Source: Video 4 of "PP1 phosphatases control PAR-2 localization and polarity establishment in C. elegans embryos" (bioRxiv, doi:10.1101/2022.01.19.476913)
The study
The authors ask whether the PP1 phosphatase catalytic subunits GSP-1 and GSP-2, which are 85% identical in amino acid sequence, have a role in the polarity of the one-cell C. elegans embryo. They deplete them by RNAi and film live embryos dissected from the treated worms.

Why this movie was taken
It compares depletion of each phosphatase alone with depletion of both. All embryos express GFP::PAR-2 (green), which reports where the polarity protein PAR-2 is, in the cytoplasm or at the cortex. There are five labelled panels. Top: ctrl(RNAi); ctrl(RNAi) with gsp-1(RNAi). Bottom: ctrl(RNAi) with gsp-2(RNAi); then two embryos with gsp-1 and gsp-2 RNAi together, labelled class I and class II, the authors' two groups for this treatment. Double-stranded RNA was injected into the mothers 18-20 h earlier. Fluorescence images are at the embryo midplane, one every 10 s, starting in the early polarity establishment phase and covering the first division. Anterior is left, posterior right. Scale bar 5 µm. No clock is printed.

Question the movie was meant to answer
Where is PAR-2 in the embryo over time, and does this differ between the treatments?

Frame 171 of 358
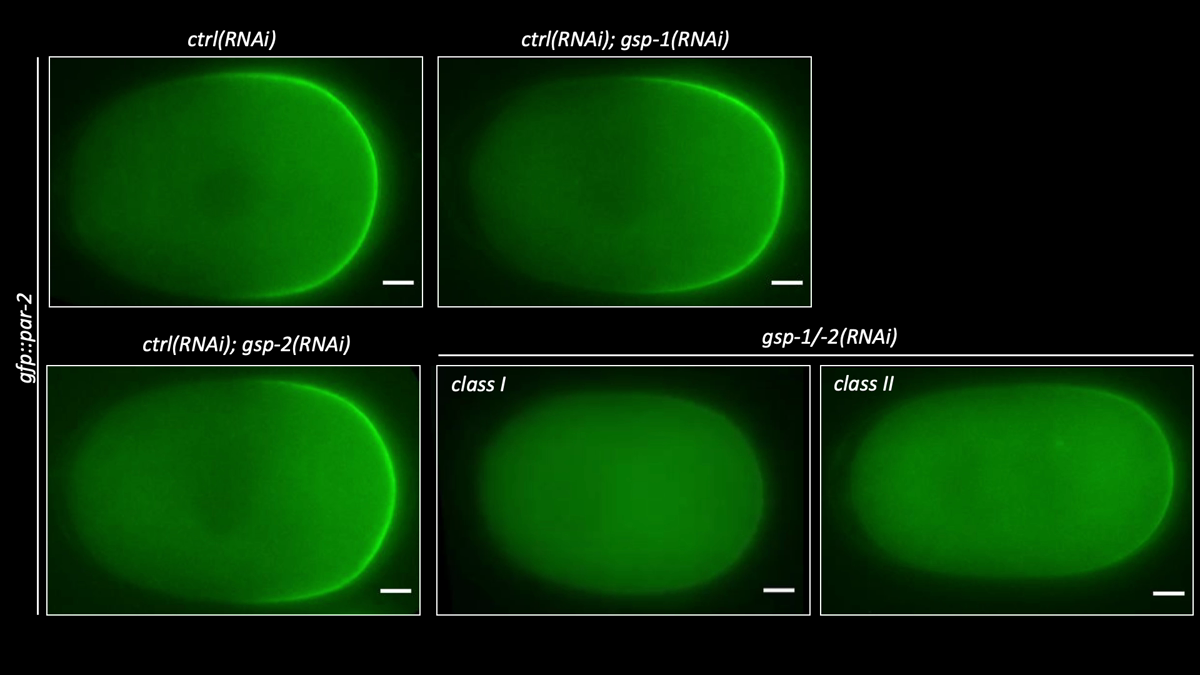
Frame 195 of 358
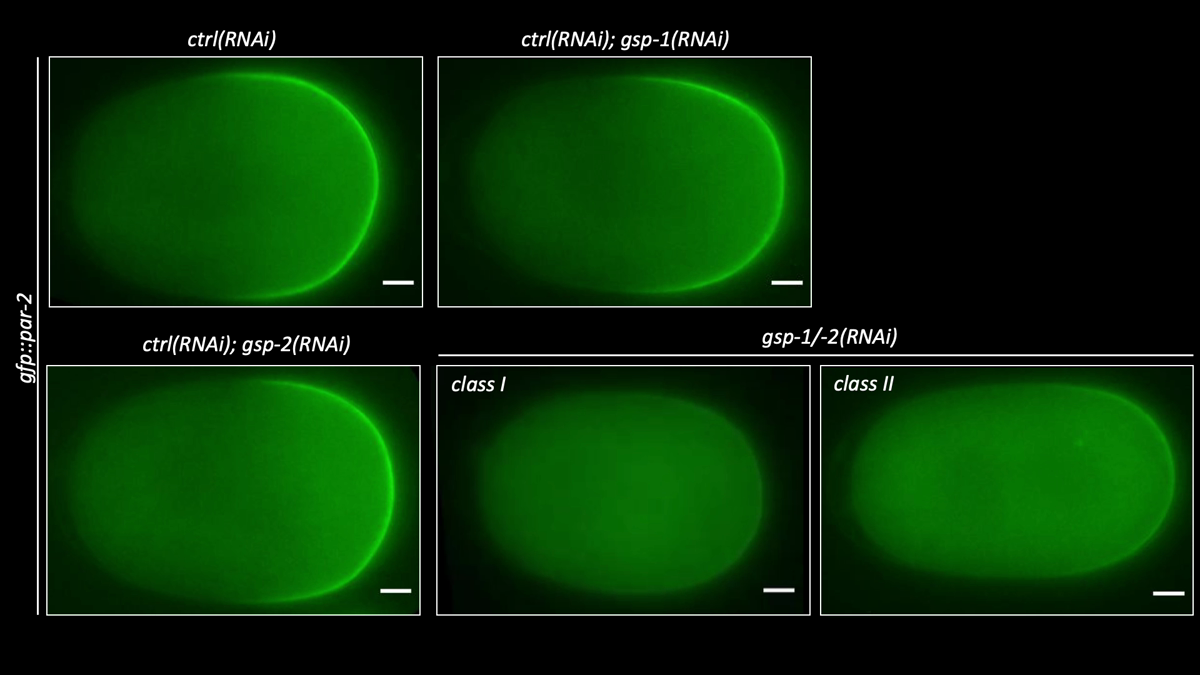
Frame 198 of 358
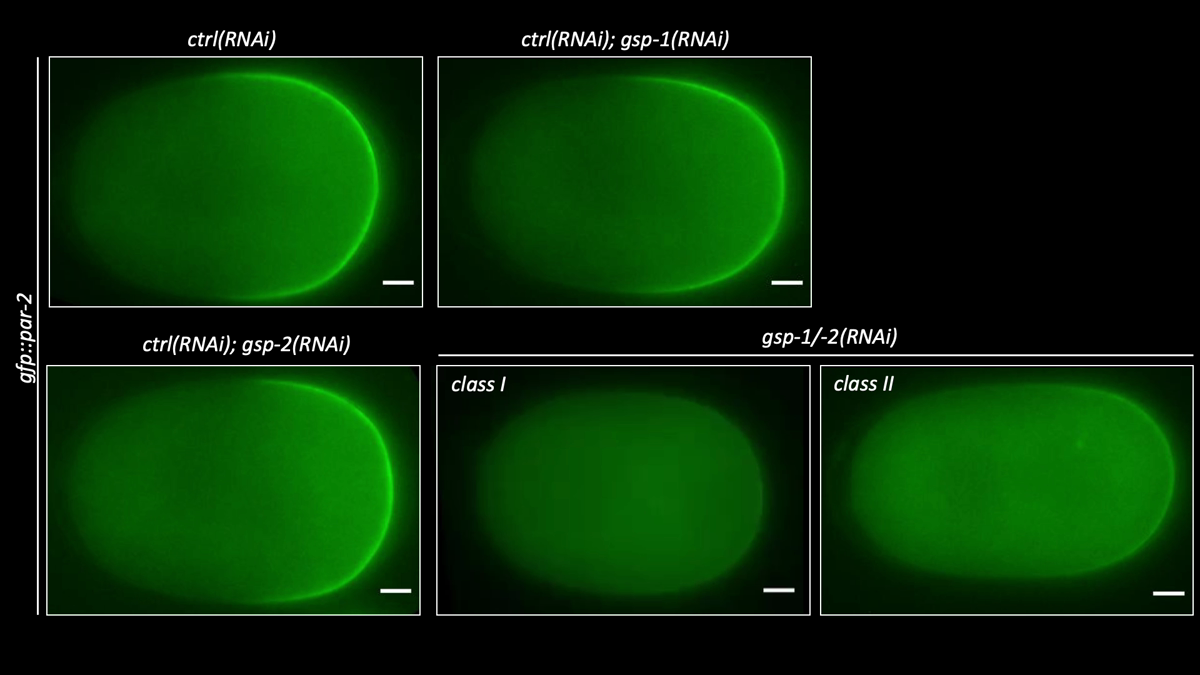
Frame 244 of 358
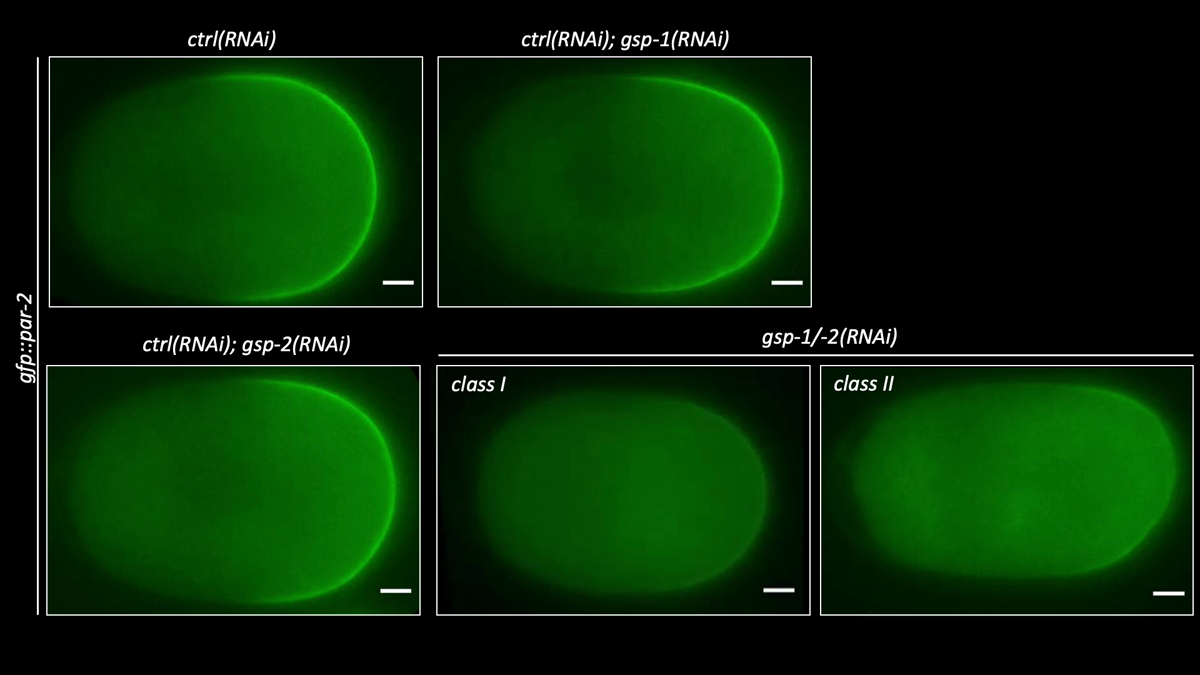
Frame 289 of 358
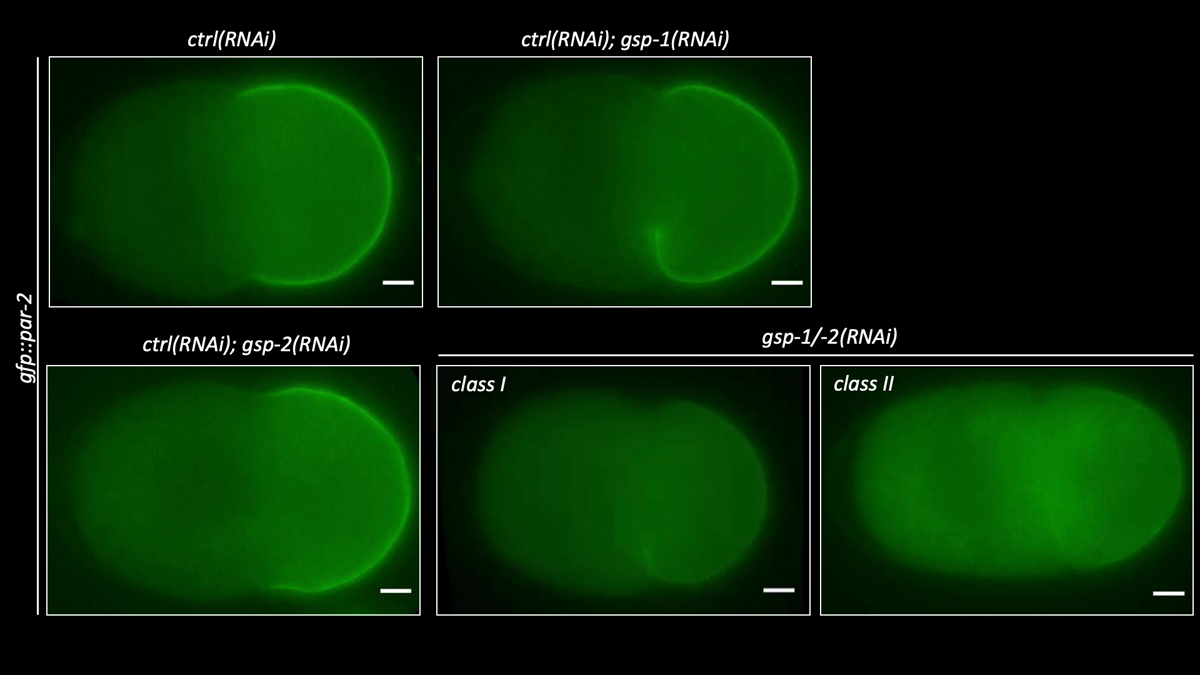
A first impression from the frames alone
A PAR-2 rim forms only late, probably in mitosis, after establishment-phase loading failed. Frames: the class I posterior cortex has no rim through about frame 183. It shows a trace near 195 and a weak posterior rim by 224-264, while the anterior edge stays bare. Known: PAR-2 loads where PKC-3 activity is low. Inference: a later, slower route may exist, through residual PP1, another phosphatase, or a cell-cycle fall in PKC-3 activity. The rim is still posterior, so the positional information survived about six minutes without visible PAR-2. Caveats: falling cytoplasmic signal could unmask a faint older rim, and the class I edge is blurred, so the focal plane may be off.

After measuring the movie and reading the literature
A faint, late rear PAR-2 rim without PP1
In the one worm embryo shown as lacking rear PAR-2 after both PP1 enzymes were depleted, a very faint rear rim builds up around the expected time of mitosis, several minutes later than in one milder sibling; a slow, incomplete block is the simplest untested explanation.

What cannot be tested comes first. One class I embryo is shown of the 11 the authors scored, with no PKC-3 or DNA marker, so neither generality nor cause can be established.

PAR-2 must reach the posterior cortex for the worm zygote to polarise. PKC-3 keeps it off, and this study proposes that the phosphatases GSP-1 and GSP-2 help it back. After depletion of both, most embryos (class I) are reported as cytoplasmic, scored at pronuclear meeting. The lead was that the class I embryo in Video 4 gains a rim late, perhaps in mitosis.

In that embryo (1 of 1) it does, barely. The posterior rim-to-cytoplasm ratio reaches 0.87 early, dips to 0.84 at frame 161 and climbs to 1.04 at 269; the anterior stays near 0.74. A true peak is present at none of the angles through 185 and 76% at 269. It is about 2.5% above cytoplasm, against 39% in control and 12% in class II. Adding the late gain to frames 113-131 would have produced a peak at 97% of angles, where none is seen, so it was not simply hidden. The raw rim also brightens after frame 200 while cytoplasm is flat.

Several measurements cut the other way. Half the final posterior excess over the anterior exists by frames 80-131 without a peak. Ratio and edge sharpness correlate at 0.82-0.92, though a real rim also sharpens an edge and about half the late rise survives adjustment. From 160 to 197 the raw rim is flat and only the cytoplasm falls. The stated onset near 195 coincides with a compression redraw. Envelope breakdown, inferred by eye from sibling panels, falls near 175-185.

The best explanation, at about even odds, is a slow and incomplete block. The class II embryo shows a sustained peak about 400 s earlier, which fits a dose series of one embryo each. The PP1-binding mutant in Video 5 also has weak posterior PAR-2, credited by the authors to microtubules, but early rather than late, so it does not repeat the late rim. Mitotic CDK-1-driven strengthening is the main biological rival and remains untested. Nothing here tests another phosphatase.

A later, smaller posterior PAR-2 domain is known from flow-defective zygotes. The source does not describe or plot class I after pronuclear meeting. What is left as new is a timing detail in one embryo and a caution about scoring one stage. Measuring all class I recordings from envelope breakdown, with residual GSP levels, would settle it.

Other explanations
1. Cell-cycle boost at mitotic entry (~27%). For: second rise starts near inferred envelope breakdown; small second RAFA peak before furrowing; CDK-1-dependent PAR-1/CHIN-1 loading and PAR-6 clearance. Against: breakdown not seen in class I; class II and RAFA start early; RAFA shows no net late gain; PAR-2 itself was not shown to follow CDK-1 in the passages read. Untested.
2. Focus, shape or unmasking accounts for most of it (~18%). For: widefield microscope, ratio-sharpness correlation 0.82-0.92, no nucleus in plane after about frame 80, flat raw rim during 160-197. Against: raw rim rises after 200, injection test, positive peak, remaining rise after sharpness adjustment, continuity with the furrow, stable anterior.
3. Another phosphatase or separate PP1-independent late route (~4%). Nothing here tests it.
4. Compression artefact alone (~1%). It blurs the timing; the rim persists and strengthens for 70 frames after the redraw.

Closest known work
Nearest, source preprint (opened): weak posterior PAR-2 in RAFA and class II. Left as new: the timing in one class I embryo after pronuclear meeting.
PMC6417861 (opened, passages): nmy-2(ne3409) zygotes form a single posterior PAR-2 domain later and smaller than control. Same: late, small, posterior. Differs: flow defect, not phosphatase loss.
PMC12632793 (opened, passages): CDK-1 raises PAR-1/CHIN-1 at the membrane and PAR-6 clearance at mitotic entry. Same: polarity strengthens in mitosis. Differs: no PP1 depletion and no PAR-2 loading oscillation in the passages returned.
PMC12714725 (opened, passages): same group, graded GSP-1/-2 and SDS-22 depletion, domain scored at pronuclear meeting; no late class I rim in the passages returned.
PMC4154684 (opened, passages): states that microtubules protect PAR-2 from PKC-3 as the zygote enters mitosis.
PMC6584329, PMC3785961: search results only, not opened.

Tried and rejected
Rejected from my own first version: the idea that an equally strong rim was hidden early by bright cytoplasm. The injection test says it would have been seen at 97% of angles at 113-131. First radial profiles locked onto the white border and the a check angle-time maps are contaminated near borders in Video 4 panels; only border-free sectors are used. Furrow trackers failed twice: all zeros, and no change in ctrl, gsp-1 or gsp-2 where a furrow is plain, so they count for nothing. Nuclear-shadow metric not usable for class II. A broken-line fit put the second rise at about frame 152 (145-158), soft because of block redraws. Positive control worked: +33-39% overshoot in ctrl, gsp-1 and gsp-2, negative at every anterior pole. Searches found no report of late PAR-2 recovery after PP1 loss.

